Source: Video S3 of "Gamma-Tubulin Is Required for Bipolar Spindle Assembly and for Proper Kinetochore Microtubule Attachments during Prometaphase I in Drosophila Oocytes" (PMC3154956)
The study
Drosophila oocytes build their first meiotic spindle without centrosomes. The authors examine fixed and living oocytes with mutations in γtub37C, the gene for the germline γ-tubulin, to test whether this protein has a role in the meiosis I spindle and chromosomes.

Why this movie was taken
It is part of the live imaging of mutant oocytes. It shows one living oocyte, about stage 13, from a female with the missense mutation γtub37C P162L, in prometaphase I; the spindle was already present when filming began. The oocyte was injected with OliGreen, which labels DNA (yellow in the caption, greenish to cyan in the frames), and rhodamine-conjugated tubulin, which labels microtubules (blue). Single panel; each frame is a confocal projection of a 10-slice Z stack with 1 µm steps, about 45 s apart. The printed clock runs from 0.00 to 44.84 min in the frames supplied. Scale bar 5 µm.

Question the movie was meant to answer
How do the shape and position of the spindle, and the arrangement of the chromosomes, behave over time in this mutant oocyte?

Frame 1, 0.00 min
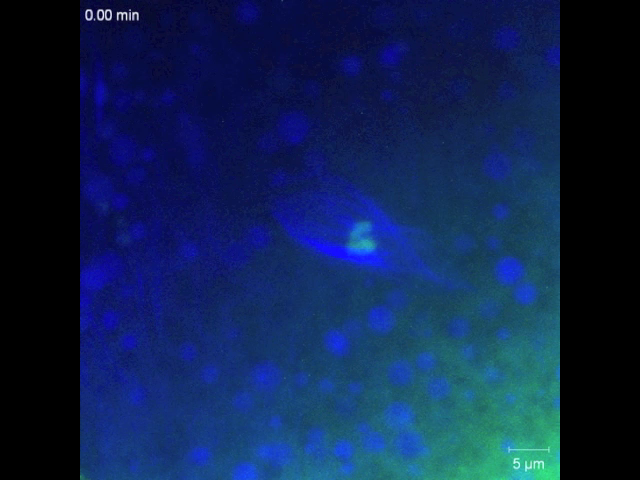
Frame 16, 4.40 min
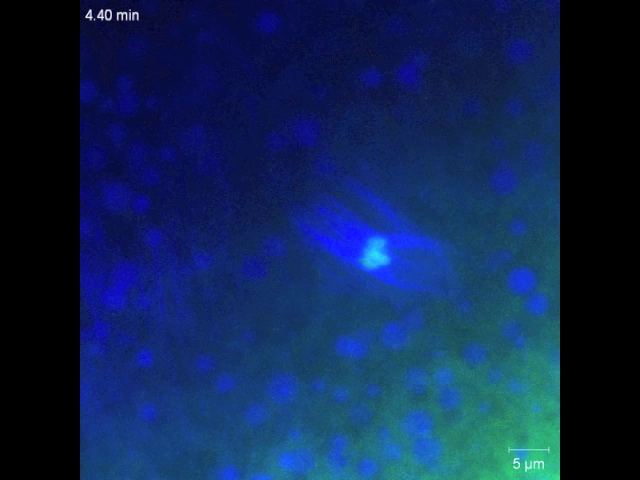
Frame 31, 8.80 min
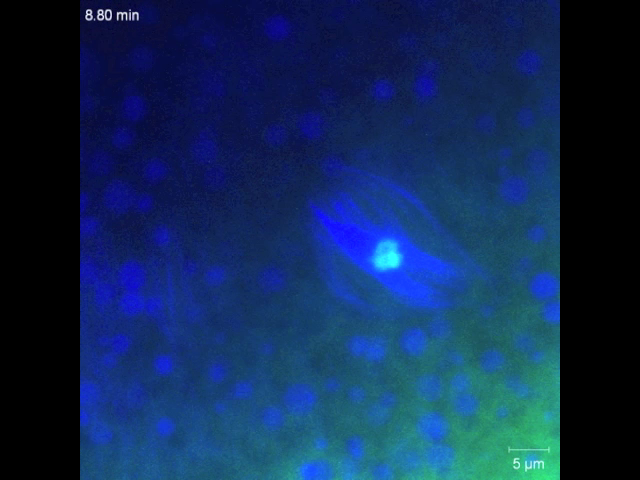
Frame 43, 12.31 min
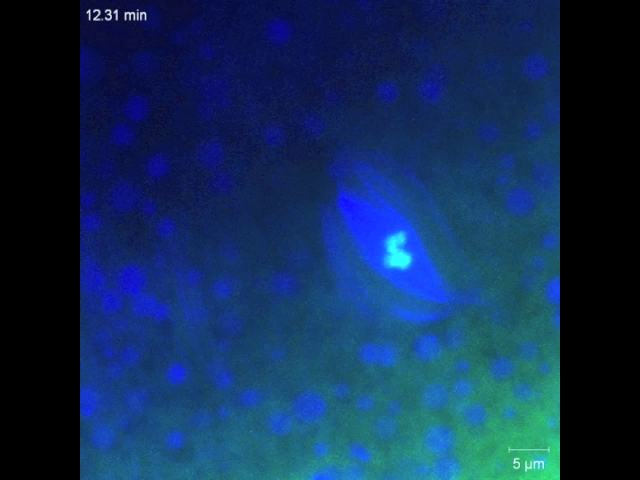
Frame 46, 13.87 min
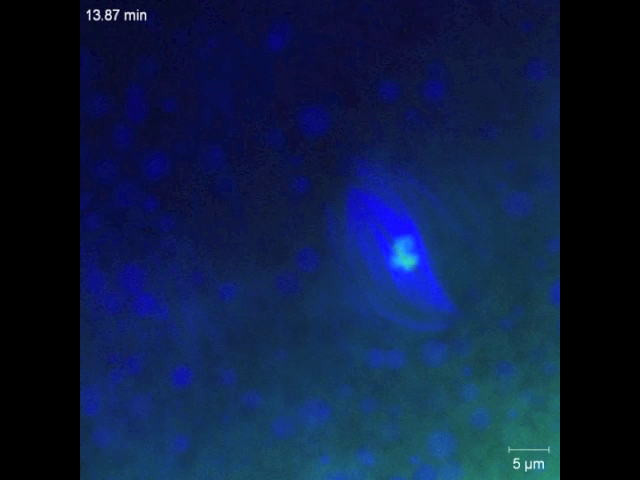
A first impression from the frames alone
The chromosome cluster keeps its heading while the spindle core turns past it. Seen: from 0.00 to about 16.5 min the two-lobed, notched DNA mass keeps nearly the same long-axis direction and a similar notch relative to surrounding cytoplasm. Over the same time the core turns by roughly 40 degrees, so the mass changes from oblique across the axis to nearly along it. Between about 17 and 20 min it re-forms as a bar across the axis, and the core's turning then pauses until about 29 min. A rigid spindle with firmly attached bivalents should carry the mass's orientation with it. Inference: the core may turn by exchanging bundles (gaining on one side, losing on the other) or by slipping around weakly attached chromosomes. Transverse chromosomes may go with better coupling, but this is one coincidence in one oocyte. Projection and lobe rearrangement could mimic it.

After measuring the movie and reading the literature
Spindle turns around chromosomes that keep their heading
In one living mutant fly egg cell the cell-division spindle swung by about 55 degrees in 16 minutes while the outline of the chromosome clump inside it hardly turned; in the one other mutant cell whose spindle turned enough to test, the chromosomes turned too.

What is missing comes first. No kinetochore marker, Z stack or photomarked tubulin is available, and the wild-type spindle turns too little to compare. Cause and mutant-specificity are therefore untested. Of two mutant oocytes whose spindle turned enough, one shows the effect and one does not.

A spindle that holds its chromosomes firmly should carry them along when it turns. In this oocyte it did not, in projection, for 16 minutes. The movie holds 50 distinct images. Between 0 and 16.5 min the spindle axis moved from 158 to 104 degrees, while the DNA axis began at 93 and ended at 94. Because the DNA is nearly round at times, I also registered each image to the next. The sum was about -4 degrees; when the spindle's steps were added artificially the method returned -59, so it would have seen coupled turning. At frame 55 the DNA matches frame 1 better unrotated (0.923) than at the spindle's angle (0.774). The cytoplasm does not rotate.

Some measurements weaken this. The DNA axis wanders between 69 and 106 degrees, the notch fills and reopens, and against frame 43 the DNA may turn 3-9 degrees with the spindle.

Of the reader's two mechanisms, pure bundle exchange is unlikely: the tubulin pattern itself turns stepwise by -56 degrees, its ridges slope continuously, and microtubules beside the DNA turn. Slip fits best. The main rival is bivalents rearranging inside the clump and keeping a similar outline by chance.

A transverse bar restoring coupling is not supported. The bar forms as the spindle is already slowing, largely by remodelling, and when the spindle turns again the DNA follows inconsistently, then splits.

In S2, same allele, both turn the same way between frames 154 and 256: spindle about 78 to 148 degrees, DNA about -1 to 80, or 51 by registration; the spindle outline there is poor. In S4 the DNA axis swings 79, 3, 71 degrees while the spindle stays within 95-104; this is clump rearrangement, not a repeat.

The source paper reports the near-60-degree rotation and the shape changes and poor kinetochore contacts in fixed mutants. The passages and figures I read do not say the mass keeps its heading. Related papers describe chromosomes moving on a spindle; my search was limited. This is a measured detail from one oocyte, consistent with the paper's conclusion but not proof of its cause.

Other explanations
1. Internal rearrangement mimics a fixed heading (0.3): bivalents move within the mass while the outline stays similar by chance. For: the notch fills and reopens, the axis wanders, and the paper infers chromosomes moving relative to one another. Against: successive shapes correlate at 0.95-0.99 with no net turn. Needs marked bivalents; not testable here.
2. Bundle exchange without turning (0.1 as sole cause). For: bundles brighten, fade and split off, and some tubulin steps correlate poorly (0.59-0.69). Against: step rotation sums to -56 deg, ridges are continuous. May contribute; needs photomarking.
3. Projection or tilt (0.1): would have to cancel about 55 deg for DNA only. Not excluded without Z stacks.
4. Field rotation, drift or focus change (under 0.03): far-field rotation within 1 deg.
5. A transverse bar restores coupling (0.1): the spindle is already slowing at 17-19 min while the bar forms. Later, as the spindle turns from 97 to 54 deg, DNA registration sums to +39 deg, although the moment axis falls from 46 to 13 between frames 115 and 139 as the clump spreads and splits. Not supported.

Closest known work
Nearest: PMC3154956 (source, opened): same movie. Reports the rotation, the shape change and, in fixed oocytes, weak attachments. Left as new: the measurement that the mass keeps its heading while adjacent microtubules turn, in one oocyte.
PMC4608789 (passages opened): Drosophila oocytes lacking kinetochore proteins. Chromosome movements depend on lateral attachments; ROD-marked kinetochores change sides of the mass in wild type. The chromosomes move; a spindle turning around them is not reported in the passages read.
PMC2615114 (passages opened): achiasmate chromosomes move along and across the spindle; translation, not relative rotation.
PMC4755749 (passages opened): human bivalents rotated by 90 deg on the spindle; single bivalents rather than the mass.
PMC10329006 (passages opened): C. elegans chromosome orientation follows spindle bipolarization and is disturbed without kinetochores.
PMC10807755 (passages opened): fly oocyte spindle rotates at activation; no slip reported there.
PMC3022845 (passages opened): another gamma-tubulin allele, bipolar spindles; no relative rotation in the passages returned.

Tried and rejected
Moment axis alone: rejected as sole evidence because the DNA is nearly round in several frames; replaced by registration. Dense flow near the spindle gave only -16 deg by frame 55, probably because static yolk dominates the fit; replaced by high-pass tubulin rings. Field rotation: rejected. Estimator bias to zero: rejected by injected rotation. Bundle exchange as sole cause: judged unlikely. Wild-type comparison: the spindle tilts only about 10-20 deg and the DNA estimate wanders by as much, so no conclusion. Coupling restored by a transverse bar: not supported. S4 as a repeat: withdrawn, since its spindle hardly turns. S4 after frame 49: segmentation lost the DNA, values not used.

